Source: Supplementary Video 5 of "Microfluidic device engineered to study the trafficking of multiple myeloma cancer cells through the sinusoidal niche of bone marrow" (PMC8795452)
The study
The authors build a chip with a flow (sinusoid) chamber lined by human endothelial cells (EA.hy926) and a stroma chamber of collagen holding human stromal cells (HS-5) and myeloma cells (MM.1S). A thin transparent membrane with 10 µm pores separates the chambers. They use it to study myeloma cell trafficking and the endothelial barrier.

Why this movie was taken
It is one of several enlarged areas, Area (iii), of a larger time-lapse (Video 2) filmed during the 4 h after the chemoattractant CXCL12 was added to the sinusoid medium. In the larger movie EA.hy926 were prelabelled green and HS-5 red, with MM.1S unstained; the crop supplied here looks greyscale. One arrow is labelled HS-5; per the Video 2 legend, red arrows otherwise mark MM.1S cells. The many dark-rimmed circles are not labelled. Single panel; no clock or scale bar visible, frame interval not given.

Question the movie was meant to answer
What, if anything, does the arrowed MM.1S cell do over time relative to the membrane and its pores?

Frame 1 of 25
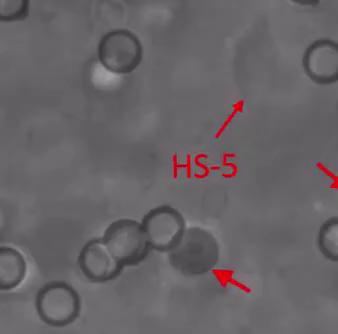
This chip models the marrow exit route: myeloma cells (MM.1S) share collagen with stromal cells (HS-5), and a porous membrane separates them from a flow chamber lined by endothelium. In marrow, stromal CXCL12 acts through CXCR4 on myeloma cells, controlling both their transendothelial migration and their retention in the niche [PMC7802348]. Here CXCL12 was added on the sinusoid side, so a CXCR4-bearing cell in the collagen should sense attraction toward the vessel. In migrating leukocytes generally, such signalling polarizes actin to the front and drives myosin contraction at the rear, letting a cell crawl and squeeze through a gap. The test is whether the arrowed cell does this.

The dark-rimmed circles are the 10 µm pores, as the authors label them in a neighbouring area of the same field; three touch or overlap in a chain. By that scale the MM.1S cell is roughly 11 to 13 µm across, so a pore would demand only modest deformation. It starts rounded and without a visible protrusion, its edge meeting or overlapping the end pore. It therefore shows no clear polarity or entry yet, and a single focal plane cannot tell which side of the membrane it occupies. It also overlies a CMFDA-labelled body seen in the authors' overview movie, probably an endothelial cell, whose shadow helps make it look dark. The HS-5 cell is faint, broad and elongated, consistent with a spread, adherent stromal cell lying out of focus.

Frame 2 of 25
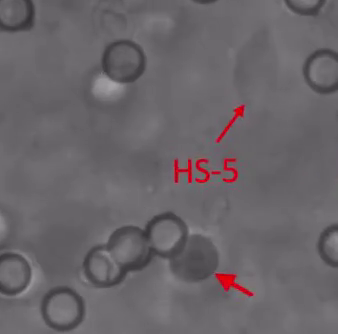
The myeloma cell stays nearly put and shows no commitment to a pore over this step, which the authors' overview of the same field times at 10 min. The pores, fixed in the membrane, shift across the view together with the cell, so nearly all of the apparent displacement is stage drift or cropping. Measured against the adjoining pore, the MM.1S cell moves by only about half a micrometre, close to the measuring limit and too little to call migration. It remains round, with no visible front, trailing tail or constriction.

A rounded shape fits a weakly adherent plasma-cell line, whose cortical tension keeps it spherical until signalling breaks symmetry. Either CXCL12 has not yet polarized this cell, or its response is too slow or too far out of plane to see here. Contact with the pore edge may simply be chance.

At the far pore of the chain, a small bright crescent now shows just outside the rim, beside a rounded outline inside it. A second, unarrowed cell may be starting to bulge from that pore. The HS-5 cell shows a clearer, tapered spindle outline, but a small focus change could explain this without any new spreading.

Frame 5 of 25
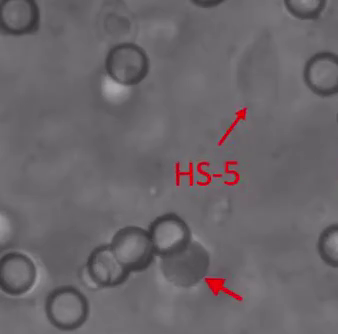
The myeloma cell has begun to move on its own. Over three successive 10 min steps it shifts about 3 µm around the rim of the end pore, always in the same direction, and the last step is the largest. That is roughly 0.1 µm/min, slow for a crawling white cell. The pores drift far less and HS-5 stays nearly in place, so stage drift cannot explain it.

The path is mostly sideways along the rim, and the cell's centre comes only about 1 µm closer to the opening. It stays round, with no visible leading edge, neck or tail, so this is repositioning at the pore rather than passage through it. The lower edge of the pore's clear opening now looks flattened where the two overlap. The cell may be starting to cover it, but refraction at the rim could look the same.

A round cell sliding this way could be making small cortical protrusions with weak adhesion, probably as CXCR4 signalling begins. Local gel relaxation or fluid leaking through the pore could also push it, and the frames do not separate these.

At the far pore, the crescent outside the rim brightens step by step while the outline inside narrows to an oval. This fits an unlabelled cell shifting part of its body out of that pore, though a focus change could add to it.

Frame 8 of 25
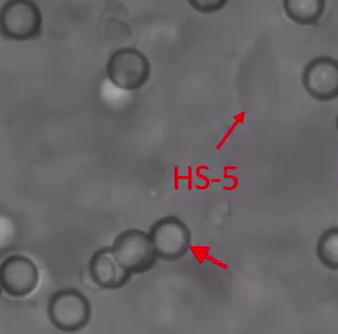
The myeloma cell leaves its place beside the pore within one 10 min interval, most simply by entering the end pore, though no frame catches it inside. Its round body is gone from frame 6 on, and the authors' arrow now points to the pore. The flattened lower edge of the opening is round again, so the cell, not rim refraction alone, was probably covering it.

In confined migration generally, actin pushes a front into the gap and rear myosin contraction helps drive the nucleus through. A cell only slightly wider than the pore would need little squeezing, so passage within 10 min, perhaps guided by CXCL12, is plausible. But the opening looks only slightly greyer and more uniform, without a clear cell outline, so the cell could be inside, already across, or detached and out of focus. The faint, diffuse shadow beside the pore is not the missing cell. It coincides with a CMFDA-labelled body in the authors' overview, probably an endothelial cell, which stayed put while the dark cell moved and vanished. That fixed label also means the arrowed cell carried little or none of it, as expected of unstained MM.1S. No detached round cell appears nearby in the overview's different plane.

Pores and HS-5 keep their relative positions. The crescent outside the far pore fades as the body inside rounds up, as if a bulge were being drawn back.

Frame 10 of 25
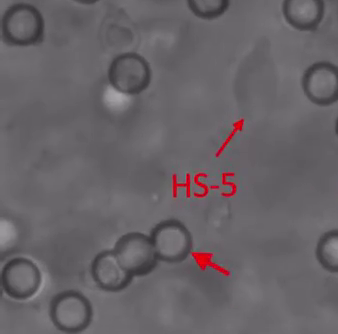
The arrowed myeloma cell does not reappear, and the end pore shows no new step that would mark a crossing. Its opening stays round and nearly uniform, with no cell edge, neck or trailing body, and its brightness changes no more than ordinary flicker. The cell has not returned to its earlier place beside the rim in this plane, which makes a brief focus lapse less likely. It still does not separate a cell lodged in the pore from one that has crossed or drifted out of focus.

The far pore of the chain is livelier. The body inside goes from a narrow oval to a rounder form filling more of the opening, while the faint crescent just outside its rim fades. This could be another cell drawing itself into the pore as its cortex rounds up, but its identity and direction are unknown, and a focus change could contribute.

HS-5 keeps its spindle shape and position, as expected of an anchored stromal cell.

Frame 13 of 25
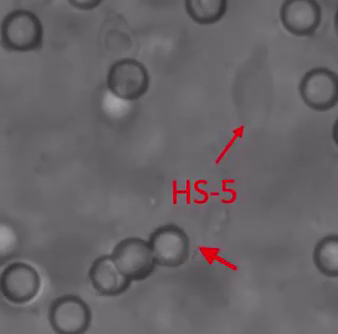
The end pore's opening flickers without revealing a cell, so the myeloma cell's whereabouts stay open. The opening turns slightly greyer by frame 12, then brightens in the current frame while its lower rim pales inside a broader grey border. Neighbouring pores change much less, so a general focus shift is a poor explanation.

A rounded cell refracts light like a small lens, so the MM.1S cell could be shifting along the pore, or an endothelial cell or residual gel could be moving over the opening. A change limited to single 10 min steps, with no cell outline, separates none of these. It cannot be taken as the cell bulging from the pore's mouth. The authors' arrow now stands off the rim, yet only compression specks fill that gap, so emergence is not shown.

The body in the chain's far pore stays put, now without the crescent outside its rim, so its earlier bulge has not led to visible passage. HS-5 remains anchored.

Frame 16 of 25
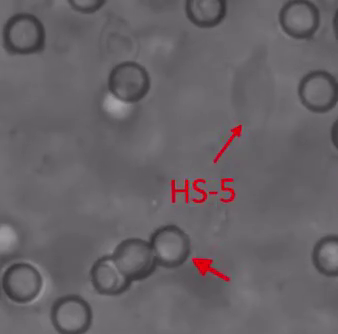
Something cell-like begins to show inside the end pore: the opening, even at first, becomes two-toned as a faint curved border separates a grey upper part from a bright lower crescent. The brightening of frame 13 fades first, and the dark ring again encloses a fairly even opening. The asymmetry then grows over frames 15 and 16, and the neighbouring pores show no such change, so flicker or a focus shift explains it poorly.

A rounded cell body filling part of the opening would refract light this way, its edge dividing covered from clear pore. It could be the MM.1S cell lodged in the pore or returning into focus, another myeloma cell, or an endothelial margin reaching over the hole. No front, neck or lobe is established outside the rim: a pale wedge there in frame 15 lies beside the arrow and does not last. The direction of movement is therefore unknown, and nothing here shows that the cell followed CXCL12.

The body in the chain's far pore stays put, and HS-5 remains anchored.

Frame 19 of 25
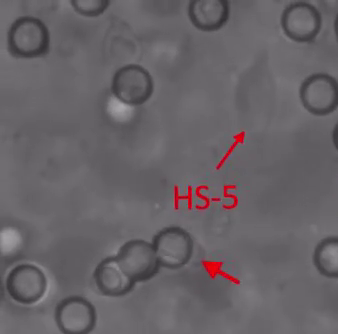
The missing myeloma cell, or another cell in its place, now seems to be putting a thin edge out of the end pore. A faint grey crescent appears just outside the rim in frame 17, mostly on the upper side facing HS-5. It fades, then shows lower down near the arrow, reaching roughly 2 to 3 µm past the opening. Inside the opening the uneven shading persists, and in the current frame a bright curved edge crosses its lower part, so material may lie both inside and outside the pore. Compression residue from the moving arrow could exaggerate the later crescent, but not its first appearance.

A border that shifts around the rim fits a cell extending and retracting protrusions while its body is held in the pore. A typical bleb grows for 10 to 30 s and retracts over 1 to 2 min [PMC4632591], so at 10 min per frame these crescents are separate snapshots, not one protrusion followed round the rim. An endothelial cell's thin margin would look similar, and one focal plane cannot give direction, so completed crossing toward CXCL12 is not shown. HS-5 and the far pore's body stay put.

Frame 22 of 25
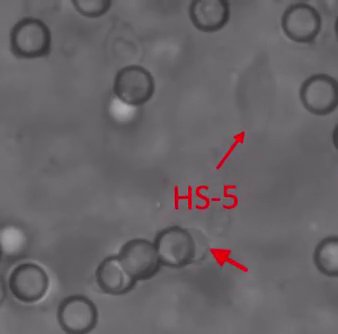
A rounded cell now seems to straddle the end pore, with part of its body over the opening and part outside the rim. In frame 20 a curved cell border appears inside the opening while a lobe reaches 3 to 4 µm beyond it. The lobe narrows in frame 21, then returns broader and more clearly rounded, as the border inside stays shifted about 1 µm toward the lobe. Together the two borders span roughly 8 to 11 µm, close to the size of the MM.1S cell seen earlier, so a thin endothelial margin is now less likely.

The lobe's in-and-out course fits a cell body held by the pore and pushing material past the rim, with cortical actin and myosin probably doing the work. In a neighbouring area of the same field, a round myeloma cell likewise vanishes at a pore, leaves a textured body inside it, and later puts out a lobe for a few frames before drawing it back. CXCL12 could guide this, but one focal plane cannot show whether the cell has crossed or is backing out on its original side, or is a different cell. The far pore's body and HS-5 stay put.

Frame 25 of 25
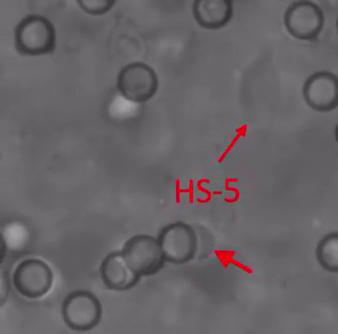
The cell at the end pore pushes out, draws back and pushes out again, so it is probing or rocking at the opening rather than steadily leaving it. The lobe outside the rim narrows in frame 23 while a curved border appears within the opening. In frame 24 the lobe shrinks to a faint wedge and the opening looks more even, though still greyer than it was soon after the cell vanished, so a body probably remains there. By the final frame a broad, rounded lobe again reaches 4 to 5 µm past the rim, little farther than in frame 22.

Such changes fit protrusions countered by myosin contraction, with the cell perhaps held by the pore wall. Frames 10 min apart can miss whole bleb cycles, so the true rhythm is unknown. Movement in depth could also make the lobe fade, though neighbouring pores and HS-5 look steady.

Overall, the MM.1S cell moves along the rim and disappears at the pore, and a similar-sized cell later straddles it. Pore entry is likely, but completed crossing or guidance by CXCL12 is not shown.

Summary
In this chip, myeloma cells (MM.1S) share collagen with HS-5 stroma, and CXCL12 is added across a membrane with 10 µm pores. In other work, CXCL12 acts through CXCR4 to control the transendothelial migration and niche retention of myeloma cells [PMC7802348]. This crop has no clock, but the authors' overview of the same 25 frames does: one frame every 10 min, 4 h in all.

In frames 1–2 the arrowed cell is round and nearly still, touching the end pore of a chain of three. By frame 5 (40 min) it has slid about 3 µm around the rim, beyond the shared drift of the pores. From frame 6 (50 min) its body is gone from the rim. Frames 6–14 show no definite cell. A curved border and uneven shading build inside the opening over frames 15–16, and a faint lobe appears outside the rim at frame 17 (2 h 40 min). In frames 20–25 a similar-sized rounded body straddles the pore, its outer lobe advancing, retracting and advancing again to 4–5 µm. HS-5 stays anchored throughout.

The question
Partly answered. The MM.1S cell moves along the pore rim (frames 2–5), disappears there within 10 min (frame 6), and a similar-sized cell later appears across the same pore (frames 20–25). The simplest reading is that it enters the pore and is still engaged with it 4 h after CXCL12 was added; the authors call it transmigrating. Two companion observations support entry: no detached cell appears nearby in the overview's different plane, and a neighbouring area shows the same sequence at another pore. However, no frame catches the entry, the cell is untracked from frame 6 until a border builds at frames 15–16, and one focal plane cannot show which side it occupies. Completed crossing is not seen: the cell still overlaps the pore at frame 25. None of the paper's movies lacks CXCL12, so guidance by the chemokine cannot be judged.

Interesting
First, a CMFDA-labelled body, probably an endothelial cell, sits beside the end pore in the overview and stays there while the arrowed cell slides and vanishes. It accounts for the lasting shadow beside the pore, and for about half of the early cell's darkness. The paler late lobe therefore need not mean that the cell changed sides. Confidence is high that the label is separate from the moving cell, moderate that it is endothelial; z-stacks with labelled MM.1S and labelled junctions would show whether the cell must pass this endothelial cell to exit.

Second, the lobe fades to a faint wedge in frame 24 and returns in frame 25, while the opening stays greyer than before. This could be repeated protrusion and myosin-driven recoil with the nucleus held in the pore, or movement in depth. I am fairly sure of the fading and return, not the cause: blebs typically retract in 1–2 min [PMC4632591], far faster than these frames. Imaging actin and nucleus every few seconds, with blebbistatin, would separate these.

Third, the far pore holds a body with a crescent outside its rim that grows over frames 2–5, fades by about frame 10 as the body rounds up, and does not return. It may be a second cell that bulged, drew back and stalled, so pores might act as resting sites. Confidence is low; cell-type labels and measured dwell times with and without CXCL12 or the CXCR4 blocker AMD3100 would test it.

